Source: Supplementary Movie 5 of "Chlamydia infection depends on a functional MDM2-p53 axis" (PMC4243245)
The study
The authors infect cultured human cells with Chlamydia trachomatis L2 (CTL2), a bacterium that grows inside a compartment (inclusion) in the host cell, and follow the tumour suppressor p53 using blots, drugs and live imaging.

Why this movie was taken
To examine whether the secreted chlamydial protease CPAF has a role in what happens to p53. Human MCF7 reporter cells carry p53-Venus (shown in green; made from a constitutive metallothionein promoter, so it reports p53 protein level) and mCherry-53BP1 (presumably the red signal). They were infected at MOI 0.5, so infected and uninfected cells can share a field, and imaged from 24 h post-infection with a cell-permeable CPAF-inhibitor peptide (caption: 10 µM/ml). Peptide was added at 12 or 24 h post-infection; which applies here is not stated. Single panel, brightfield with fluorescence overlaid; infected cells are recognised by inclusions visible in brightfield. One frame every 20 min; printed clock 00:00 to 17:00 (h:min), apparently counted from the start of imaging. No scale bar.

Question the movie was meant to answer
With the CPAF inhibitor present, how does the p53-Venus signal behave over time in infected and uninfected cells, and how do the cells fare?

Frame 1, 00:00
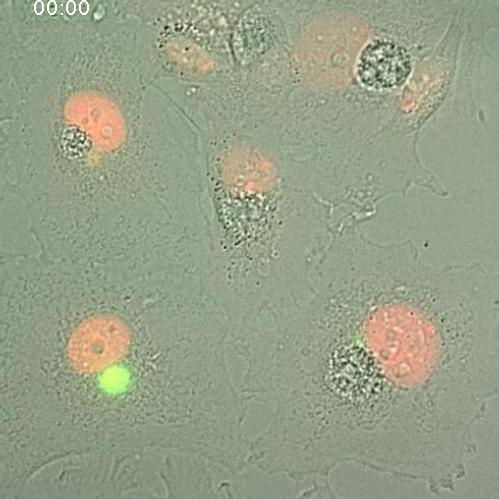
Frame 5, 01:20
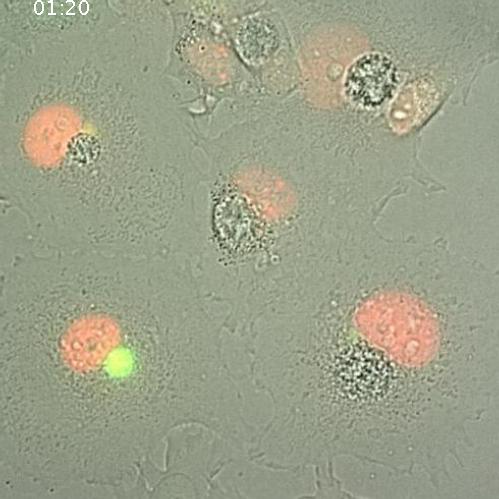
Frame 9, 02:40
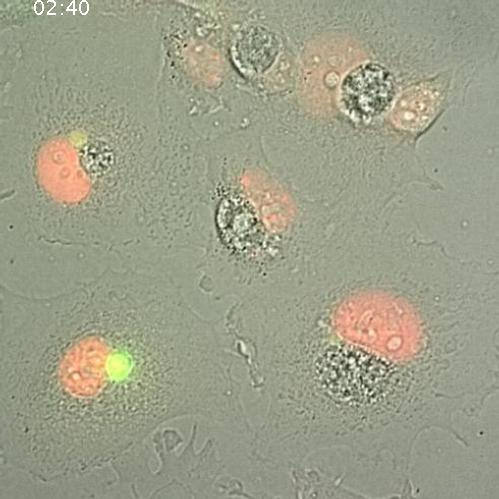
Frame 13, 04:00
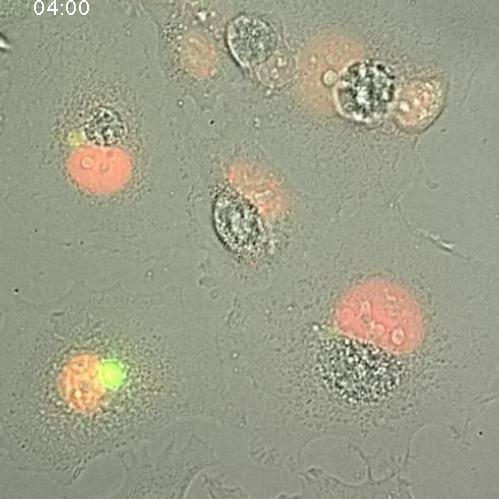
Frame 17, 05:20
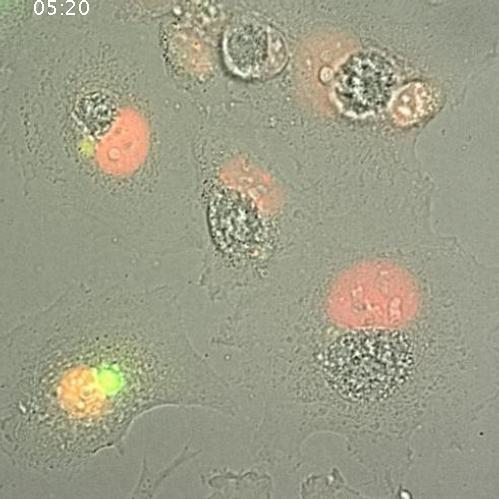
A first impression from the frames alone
All measurable nucleus–partner pairs turn in the same handed sense, including a cell with no visible inclusion. Frames: the upper-left pair makes about three counterclockwise turns. The central nucleus first swings back slightly, then passes from above its inclusion to the left, below and right, roughly 260° net counterclockwise. The lower-right pair turns about 90° counterclockwise before its nucleus disperses. In the lower-left cell, which the notes did not score for direction, the Venus body passes from below-right of the nucleus over the top to its left, about 245° in the same sense. The top nucleus moves from left of the dense inclusion to below it, though converging inclusions could push it there. Known: cultured cells can have chiral actin flows, and nuclei can be turned by dynein. Inference: a host cytoskeletal handedness, rather than the bacterium, may set the direction, with the inclusion acting as a visible marker or handle. A shared sense in five neighbours is a small sample but goes beyond the one spinning pair stressed in the notes.

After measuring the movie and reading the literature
Five of six pairs turn; handedness unproven
In one movie of Chlamydia-infected cells, five of six nucleus-partner pairs end up turned anticlockwise, only three of them as clear turning of the nucleus itself, while the sixth reverses and cells in the paper's other movies turn both ways, so a shared built-in handedness is not shown.

First, what fails or is missing. A strict shared direction is contradicted by reversals, and the tests that could show a weaker bias (known image parity, many isolated cells, blocking actomyosin or dynein) cannot be run on these files.

A Chlamydia inclusion dents the host nucleus and makes a pointer: when the pair turns, the turn can be read off. In this movie 5 of 6 followable pairs end up turned counterclockwise, and in 3 of 6 the nucleus itself clearly spins. The upper-left pair makes more than two turns by frame 41 (inclusion +794°, nuclear texture +891°). The central pair ends about 180-230° round and the lower-right about 115° before its cell rounds up, apparently to divide. Whole-field rotation sums to 4°, and the measurement recovered imposed rotations.

The other two named pairs are weaker. The Venus body changes angle by 246°, but largely because the nucleus moved 60 px past it and the two then separated. Nuclear spin in this cell and in the top cell changes sign with the settings, and the top nucleus moves as two inclusions converge.

The sixth pair, not counted by the first reader, goes from lower right over the right side to the top of its inclusion, then back to the bottom (by eye). The central cell also starts 43° clockwise.

In untreated Movie 1 one pair turns about 140° clockwise and another swings clockwise, counterclockwise and clockwise again. In Movies 1-3, tracks with at least 50° net spin split 6 clockwise to 4 counterclockwise, and 14 of 24 are clockwise by ellipse axis. Against my reading, 17 of 24 are clockwise by net spin (p = 0.06, many within noise). The sign cannot be matched to Movie 5, taken on another microscope, so a weak common bias is not excluded.

I conclude that cells can hold a direction for hours and can reverse; five of six matching signs (p = 0.22 as coin flips) do not establish chirality. The cause of turning is untested, because no cytoskeleton was imaged.

Handed nuclear rotation is known: isolated Caco-2 nuclei turn one way at about 50° per hour through actin and myosin II (PMC12387757). What is left as new is modest: a nucleus turning together with a Chlamydia inclusion, most clearly in one cell. The source paper does not discuss rotation in the passages, Figures 1-2 and supplementary text examined; searches showed no such report, which is weak evidence of absence.

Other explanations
1. Shared host chirality, strict or weak (first reader), about 20%. For: 5 of 6 net CCW; 17 of 24 net CW on the other microscope would fit one bias with opposite parity; isolated Caco-2 nuclei turn one way at about 50°/h (PMC12387757), close to the upper-left cell's rough 60-65°/h. Against: reversals in the sixth cell and Movie 1 rule out a strict rule; only 3 of 6 pairs have robust nuclear spin; the ellipse measure gives only 14 of 24.
2. Passive repositioning by growing inclusions, migration, shape change and division. Overlaps with the best explanation; about 60% as main cause in the top, Venus-body and sixth cells. For: the top nucleus shifts as two inclusions converge; the Venus body separates from a translating nucleus. Against: cannot give more than two turns in the upper-left cell.
3. Bacterium-driven or CPAF-peptide-driven turning, about 10%. For: the fastest turn is in an infected, peptide-treated cell. Against: rotation occurs without peptide in Movie 1; uninfected spin there (-93, -101°) is too noisy to decide.
4. Stage drift, field rotation or tracking error, below 2% for the three strong pairs.

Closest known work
Nearest opened: PMC12387757 (passages). Isolated Caco-2 cells; all rotating nuclei turned CW seen from above at about 50°/h with cytoplasmic circulation, dependent on actin and myosin II. Same: carcinoma epithelial nuclei turning for hours at similar speed. Differs: no infection, isolated non-migrating cells, strict one-way sense; here the sense is mixed and parity unknown. It cites CCW nuclear rotation in HFF fibroblasts (Tee 2015) and chiral rotation in zebrafish melanophores; neither opened.
Left as new: only that a nucleus and a Chlamydia inclusion turn together for hours (clearest in 1 of 6 pairs), a modest case.
PMC9729015 (not opened; abstract opening): breast tumour lines alter endothelial chirality on micropatterns; not nuclear rotation.
PMC3750546 (not opened; abstract): live imaging of inclusion fusion and microtubules; no rotation in the text shown.
Three searches for nucleus or inclusion rotation in infected cells showed no such report; weak evidence of absence.

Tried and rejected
Whole-field rotation as the cause (rejected, +4°). Small top-right and top-left nuclei (tracks 1 and 6): spin unusable, values change with step size, correlation 0.4-0.5. The nucleus after the apparent division, -16°, uninformative. Movie 1's top-right pair: inclusion +30°, spin +107°, ellipse +157°, too inconsistent to use as a clear case, though its sign is CCW. Movie 1's bottom pair net values (-352° spin including the detachment before division, -33° inclusion) disagree, so I rely on the visible swings. Comparing absolute sense between Movie 5 and Movies 1-4: rejected, different microscopes. Movie 4 was viewed and tracked but its rotation not scored.

